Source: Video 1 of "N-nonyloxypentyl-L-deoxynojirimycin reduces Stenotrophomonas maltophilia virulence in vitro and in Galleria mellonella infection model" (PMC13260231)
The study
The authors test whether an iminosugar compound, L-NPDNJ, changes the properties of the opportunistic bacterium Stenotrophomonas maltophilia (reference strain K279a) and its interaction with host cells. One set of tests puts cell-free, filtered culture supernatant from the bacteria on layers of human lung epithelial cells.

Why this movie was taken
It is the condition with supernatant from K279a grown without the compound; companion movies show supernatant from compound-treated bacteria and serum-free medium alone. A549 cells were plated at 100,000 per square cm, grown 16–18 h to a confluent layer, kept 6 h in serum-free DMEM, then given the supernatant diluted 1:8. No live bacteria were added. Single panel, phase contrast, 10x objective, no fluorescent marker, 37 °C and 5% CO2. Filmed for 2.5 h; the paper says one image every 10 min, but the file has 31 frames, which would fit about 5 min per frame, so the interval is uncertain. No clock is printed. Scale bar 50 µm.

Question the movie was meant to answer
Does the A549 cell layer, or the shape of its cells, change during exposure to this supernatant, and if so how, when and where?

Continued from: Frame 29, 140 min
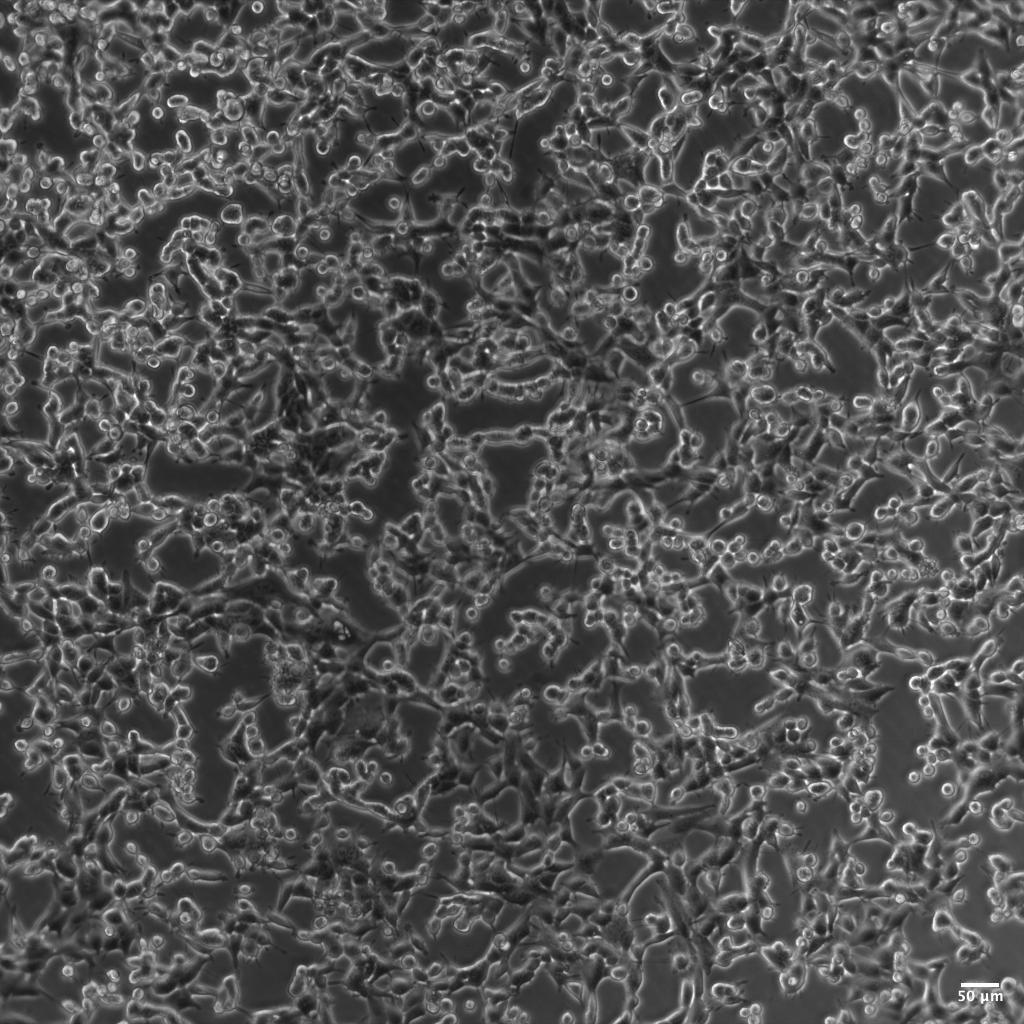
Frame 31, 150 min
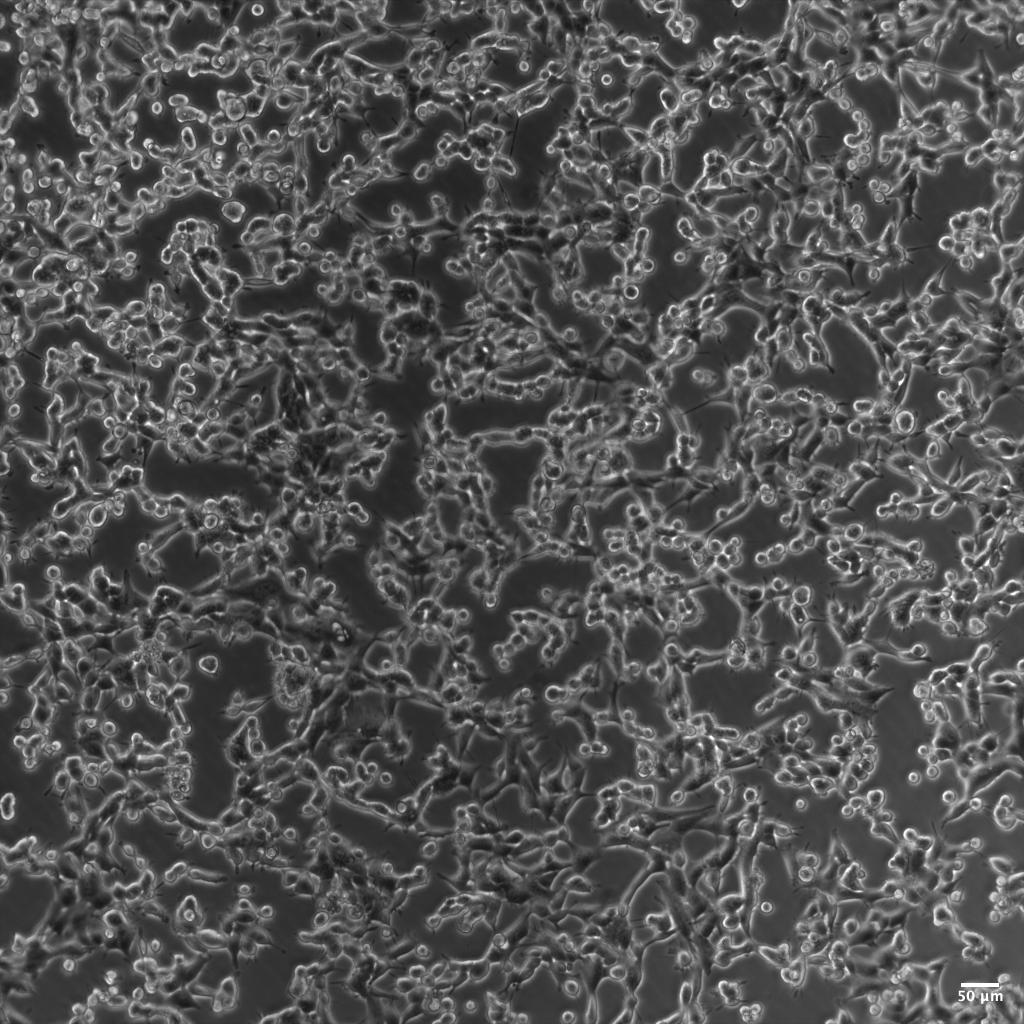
The A549 cells are still retracting at 150 min, and the last links across the net are snapping. In the upper middle of the close-up, a bridge of cells between two openings lets go between 140 and 145 min: part of it pulls back into a compact, lobed clump held by taut straight fibres, and the openings join into one about 120 µm long. The clump then hardly changes by 150 min, as expected once its tension is spent. Near the outer edge of the other half of the field, bare floor expands around a clump whose cells become separate spheres but stay stuck together.

Open floor rises at nearly the same rate as before, from about 16% to 20% of the field, mostly by older gaps growing and merging. Even the first hole, nearly static until 140 min, lengthens again at its mobile end while its opposite edge stays put. Such sudden release fits groups of cells held by their last few adhesions. Most clusters stay in place, so some matrix tethers and cell–cell contacts probably survive, and mass detachment is not seen.

Overall, the sheet tightened from about 60 min, first opened at about 75–80 min, then failed at many sites within roughly an hour. That fits a dissolved factor such as secreted proteases, but their identity, cell viability and reversibility remain untested here.

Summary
A549 cells stay flat while integrin anchors to matrix and cadherin contacts with neighbours balance actomyosin tension. Through about 40 min of exposure the sheet looked unchanged, with a few cells rounding, apparently dividing or probably dying inside it. By 60 min cell borders were thickening across the whole field, probably as cells began to contract, and at 75–80 min a first opening about 30 µm wide appeared. From 85–100 min gaps opened at many separate sites. By 120 min the sheet was a net of contracted cords around bare floor, and by 150 min most cells had become rounded or tapering and sat in beaded chains and clusters, with bare floor still expanding.

Gradual loss of matrix anchorage, with surviving contacts passing load between cells, probably explains the long lag and rapid failure. In other work, secreted *S. maltophilia* proteases round and detach A549 cells (PMC7053507), so they are plausible agents, but this movie does not identify the factor. Times assume 5 min per frame.

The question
Yes: both the layer and the cells change during exposure. The 0 and 40 min frames show a joined, polygonal sheet; 60 min shows thicker borders everywhere, 80 min a first small opening, 120 min widespread gaps, and 150 min rounded or tapering cells in cords and clusters. Damage appears across the field rather than spreading from one site, although some patches yield later and a few cells remain flattened at the end.

The movie answers what changes and where clearly. It answers when only partly, because the frame interval is uncertain. The medium-only companion stays confluent for all 31 frames, with no comparable border thickening, so the supernatant is the likely cause. In the companion with supernatant from compound-treated bacteria, the same thickening begins about 30 min later (about 85–105 instead of 55–75 min), clear gaps appear only from about 110–120 min, and more of the sheet remains at the end. This fits weaker or slower activity, but each condition is one field. The active factor and cell viability cannot be judged here.

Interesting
1. Cells stay joined in chains at 120–150 min while their spread area collapses. Matrix anchorage probably fails before many cell–cell contacts (moderate confidence), even though purified StmPr1 can degrade E-cadherin in other work (PMC7053507). Imaging E-cadherin, paxillin and fibronectin over time, with and without a serine protease inhibitor, would test the order.

2. Some hole edges stay put while others give way: the first large gap in the close-up keeps one edge fixed from 100 to 150 min, gains only about a tenth in area from 120 to 140 min, then lengthens at its other end. Spiky, tapering cells also persist in the lower half. Local matrix or adhesion strength may set where cells yield (the pattern is clear, the cause a guess). Mapping matrix and focal adhesions beforehand, or plating on patterned matrix, could predict hole positions.

3. Border thickening starts almost together across the field about 20 min before gaps become numerous, suggesting a gradual loss of balance that reaches a threshold at which released load overwhelms remaining anchors (moderate confidence); delayed signalling that raises contractility could look similar. Supernatant dilutions should shift the lag under either model. Blocking myosin II would show whether tension drives the collapse, while traction imaging could separate rising contractility from weakening anchorage.

